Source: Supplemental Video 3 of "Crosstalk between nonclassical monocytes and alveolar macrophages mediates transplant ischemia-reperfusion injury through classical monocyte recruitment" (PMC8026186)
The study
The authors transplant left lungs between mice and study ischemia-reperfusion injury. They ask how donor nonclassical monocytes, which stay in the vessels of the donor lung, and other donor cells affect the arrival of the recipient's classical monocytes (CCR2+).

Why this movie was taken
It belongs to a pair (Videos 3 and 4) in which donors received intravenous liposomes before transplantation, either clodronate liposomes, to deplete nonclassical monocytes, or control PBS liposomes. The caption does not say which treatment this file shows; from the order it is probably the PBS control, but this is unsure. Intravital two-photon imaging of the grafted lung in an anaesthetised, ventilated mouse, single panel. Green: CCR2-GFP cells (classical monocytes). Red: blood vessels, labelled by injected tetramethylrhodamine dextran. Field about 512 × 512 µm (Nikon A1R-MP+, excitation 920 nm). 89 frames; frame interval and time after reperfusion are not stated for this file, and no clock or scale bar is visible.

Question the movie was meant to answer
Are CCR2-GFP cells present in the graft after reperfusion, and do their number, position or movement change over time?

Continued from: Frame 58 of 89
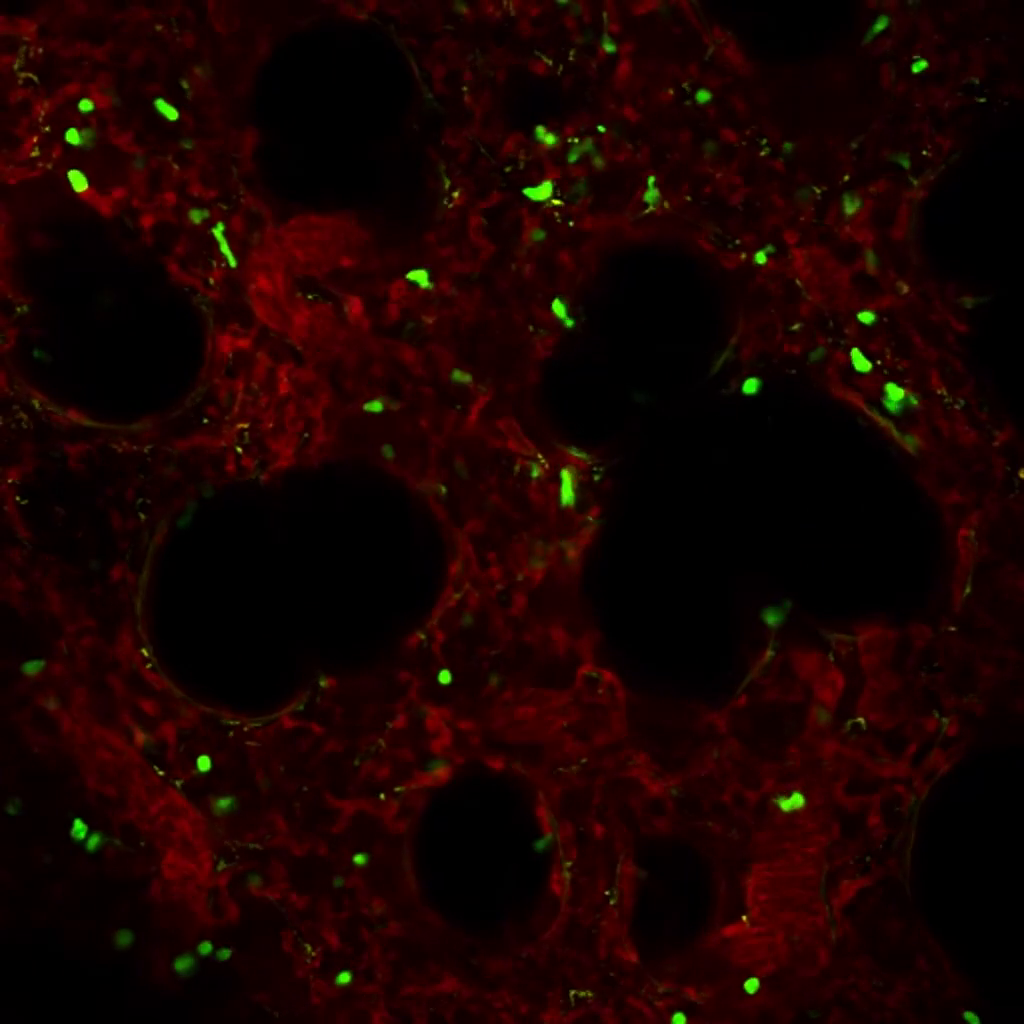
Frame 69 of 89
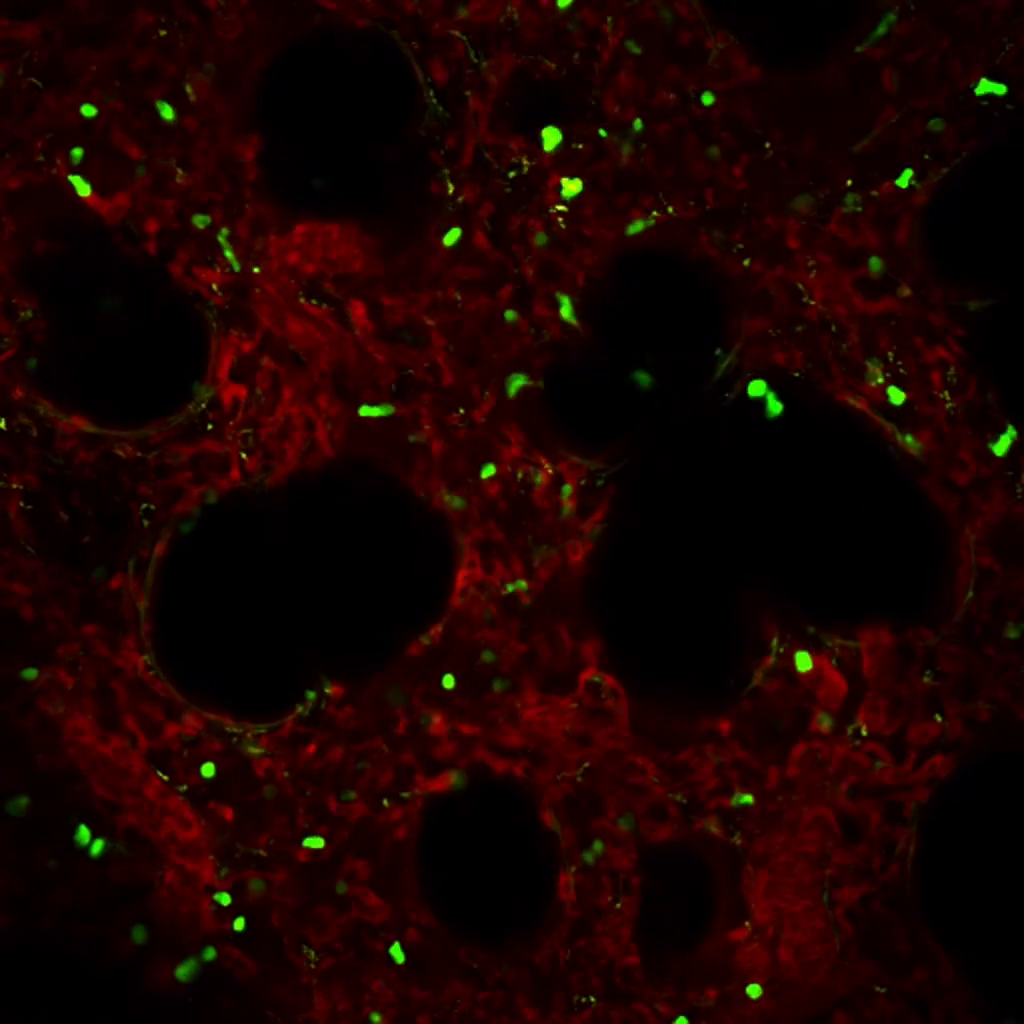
Retention above the large right alveolus proves temporary, while crawling continues along alveolar rims and vessels. Three bright classical monocytes are grouped there at frame 62; one is gone at frame 63 and another at frame 65, leaving one bright cell. The neighbours and rim elastin hold still meanwhile, so detachment into blood or fast crawling is likely, although depth shifts could hide cells.

The rod at that alveolus's near edge breaks up by frame 60. From there a monocyte appears to climb the adjoining rim by roughly 35 µm, dimming midway and brightening by frame 67, as expected if the curved wall carries it through the plane. Another monocyte crosses the central septum by about 25 µm. The one over the wide streaked vessel carries on across it by a similar distance, to the edge opposite its start. A further monocyte comes into view at the septal tip and by frame 63 lies bright over the small vessel there.

At the alveolus's upper corner, a dim cell brightens and closes on a stationary one until they touch, probably along the wall, though an airspace position cannot be excluded. Two cells above the left alveolus also meet, forming one rod by frame 68.

Possible arrivals, such as two cells settling beside the left-hand streaked vessel, offset losses, so numbers stay level; the airspaces show no obvious dextran.

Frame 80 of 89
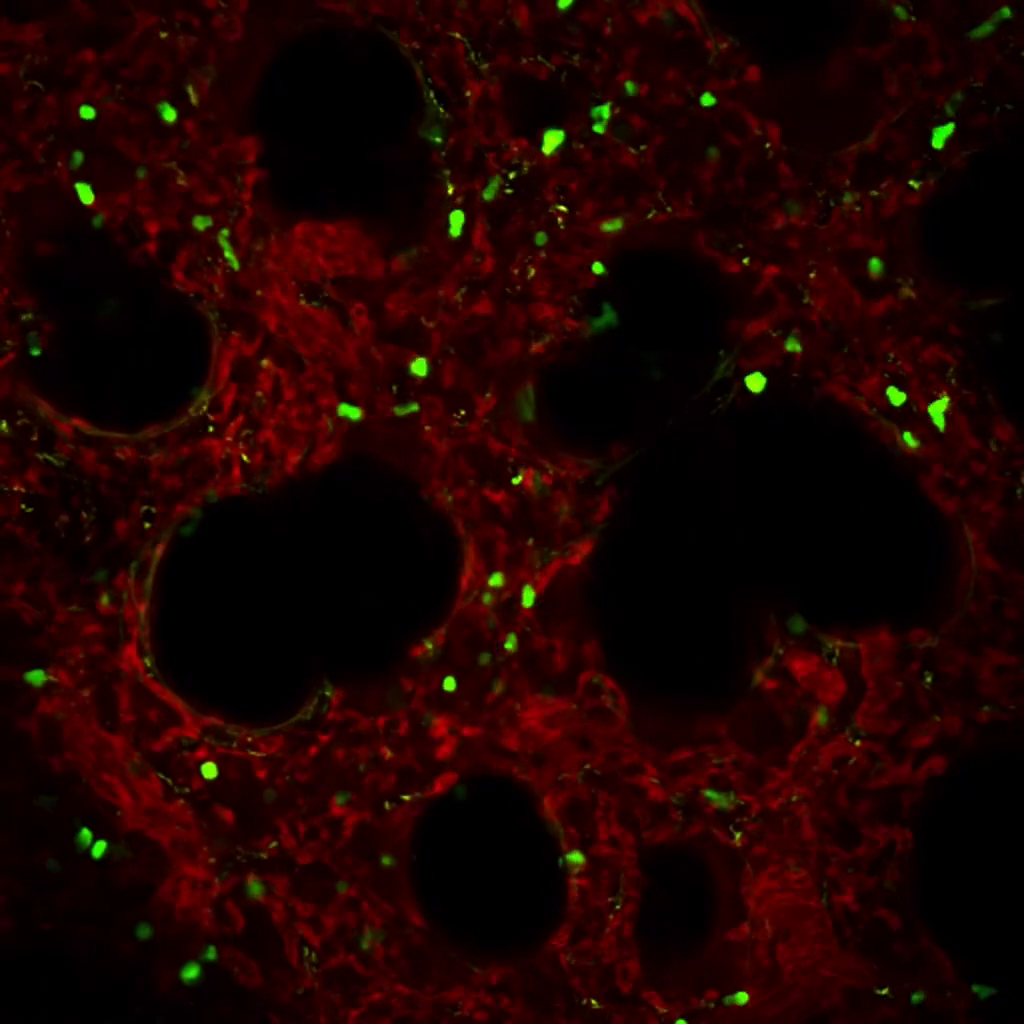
Classical monocytes keep redistributing within the graft, regrouping locally without a clear rise overall. At its upper right, one creeps steadily along the septum by about 30-35 µm, a pace and persistence that suggest crawling. Beyond the large right alveolus, another creeps about 20 µm up to frame 78, then covers as much again in two frames toward a lodged monocyte on the outer rim, where three now sit close together. Such a change of pace fits a cell that crawls in bursts.

Above the left alveolus, a rod gives way to two cells by frame 73 and a third joins by frame 76. Further cells then appear down the central septum; they may have travelled along the alveolar rim, though their identities are uncertain. In the lower graft several bright monocytes disappear, offsetting these gains.

The touching pair on the right alveolus's upper corner resolves to one cell. Below it, a monocyte leaves the septal tip, dims over the airspace and partly returns by frame 80, probably along an out-of-focus wall, although entry into the airspace cannot be excluded. No dextran flooding accompanies it.

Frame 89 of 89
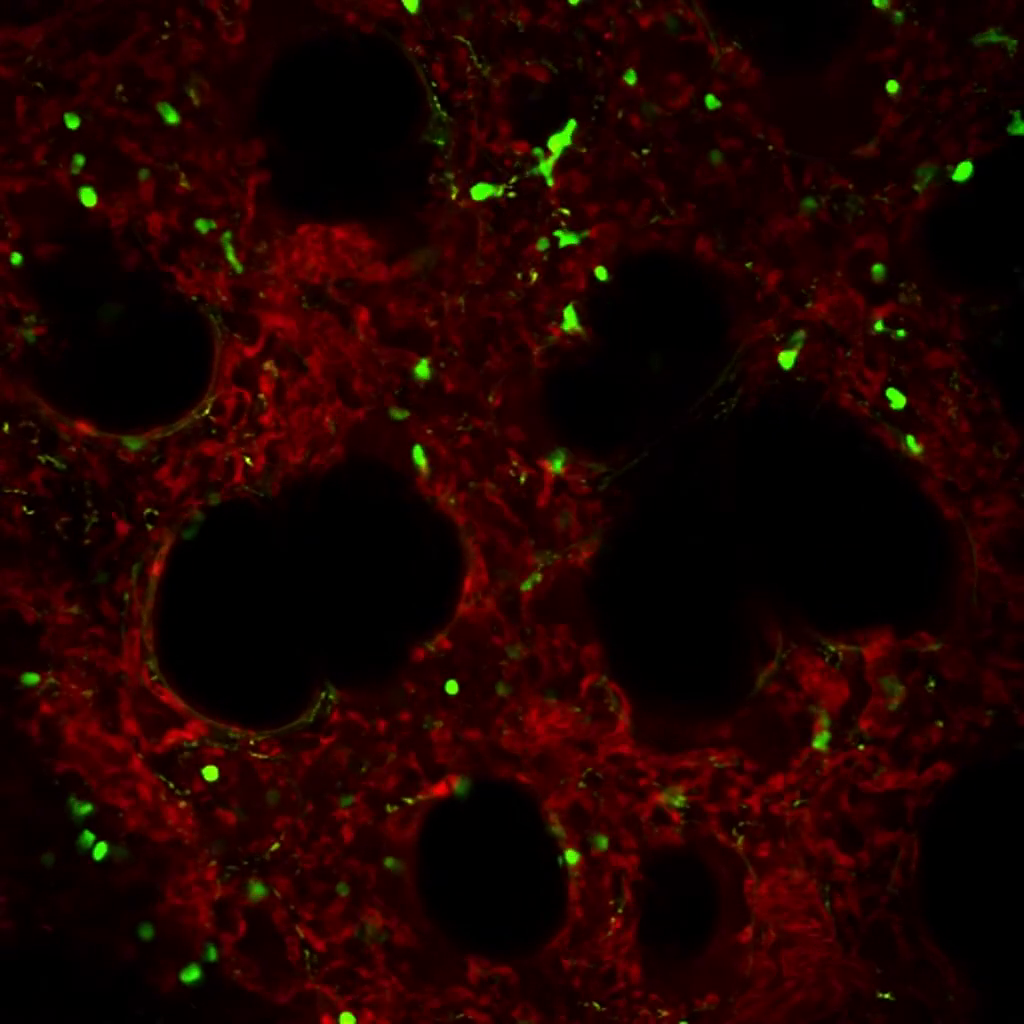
Classical monocytes end the movie as they began, with some lodged and others crawling and regrouping, and with no sustained gain over these last frames. In the septum above the small upper alveolus, one extends toward its neighbour at frame 83 and touches it by frame 84. The joined body contracts at frames 87-88, when a smaller piece or cell lies apart, and is branched again at frame 89. Such local gathering could reflect a shared adhesive or chemokine-rich patch, though nothing here reports either.

The dim monocyte over the airspace returns to the septal tip, bright and compact from frame 81, then crawls roughly 35 µm along the small vessel to its far side by frame 86 before dimming out of the plane. This return strengthens the case for crawling along a curved wall rather than entering the airspace.

The trio on the large right alveolus's outer rim was temporary: one leaves by frame 83, when a lobed cell appears about 40 µm up the septum, possibly the same one. A monocyte apparently crawls a similar distance onto the left alveolus's upper rim. The central septum loses several cells, offsetting local gains, while airspaces still hold no obvious dextran.

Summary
The graft's capillary mesh wraps its airspaces, and CCR2-GFP classical monocytes lie in or on this network. They must adhere to the endothelium or wedge in capillaries to stay; weaker attachment lets them crawl or return to blood. From frame 1 the cells are already present, and streaked vessels suggest flow. Some never leave, such as the compact cell between the left and lower alveoli, which moves only with the tissue in all 89 frames. Others crawl: one travels about 35 µm between frames 23 and 30, pauses at a septal tip, then turns back along a small vessel; another follows the small upper alveolus's rim for about 50 µm in frames 47-53. Gathering is local and reversible. A group forms above the large right alveolus at frames 34-36, loosens by frame 47 and shrinks by frame 65; a pair joins in the upper septum from frame 84. Airspaces show no convincing dextran flooding; a haze in the left alveolus comes and goes with the focal plane. Visible monocytes roughly double by about frame 50 and then level off, though part of that rise comes from the shifting plane.

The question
The movie answers this partly. Presence is clear from frame 1, and movement and regrouping are clear throughout. Number is less certain. In tissue that stays in view, about 12 bright cells in frames 1-11 become about 17 by frames 19-23, 24 by frames 37-40 and 27 by frames 48-53, then stay near 26-30 to the end. A lodged cell keeps the same brightness, so this is not a detection drift. Depth does matter: a one-frame plane change at frame 12 adds about eight cells. In patches with the best-matched vessel pattern, the GFP-positive area is still about 70% larger late than early, so a modest rise is probably real. Arrival from blood and exit from vessels are unproven. The paired movie, with about 11 cells falling to six or seven over 29 minutes, shows no rise. That fits this file being the PBS control, but neither treatment is confirmed, and one graft each, displayed differently, cannot establish a role for donor nonclassical monocytes.

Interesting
1. A rod-shaped GFP cell beside the upper-left alveolus keeps its place and orientation from frame 1 to frame 89, fading only when the plane moves. It could be a monocyte wedged in a capillary or a resident CCR2-expressing cell. Its persistence is fairly sure, its identity is not. Staining for Ly6C and macrophage markers, with an endothelial label in z-stacks, would test this.

2. Monocytes repeatedly meet at shared septal sites, then separate. Patches of adhesion molecules or chemokine could explain this, as could capillary narrowing or chance. Confidence is moderate. Tracking in 3D against randomised paths, with integrin or CCR2 blockade, would distinguish these.

3. The two lower airspaces look narrower at frame 89 than at frame 1, and wide tissue separates many airspaces. This could mean local deflation or interstitial oedema. However, the larger one loses more than half its area in frames 43-47 and regains much of it by frame 80, and the smaller one almost vanishes around frames 10-12 before reopening, so a curved wall crossing a shifted plane is the better explanation. Ventilation-gated z-stacks and wet-to-dry weights would settle it.

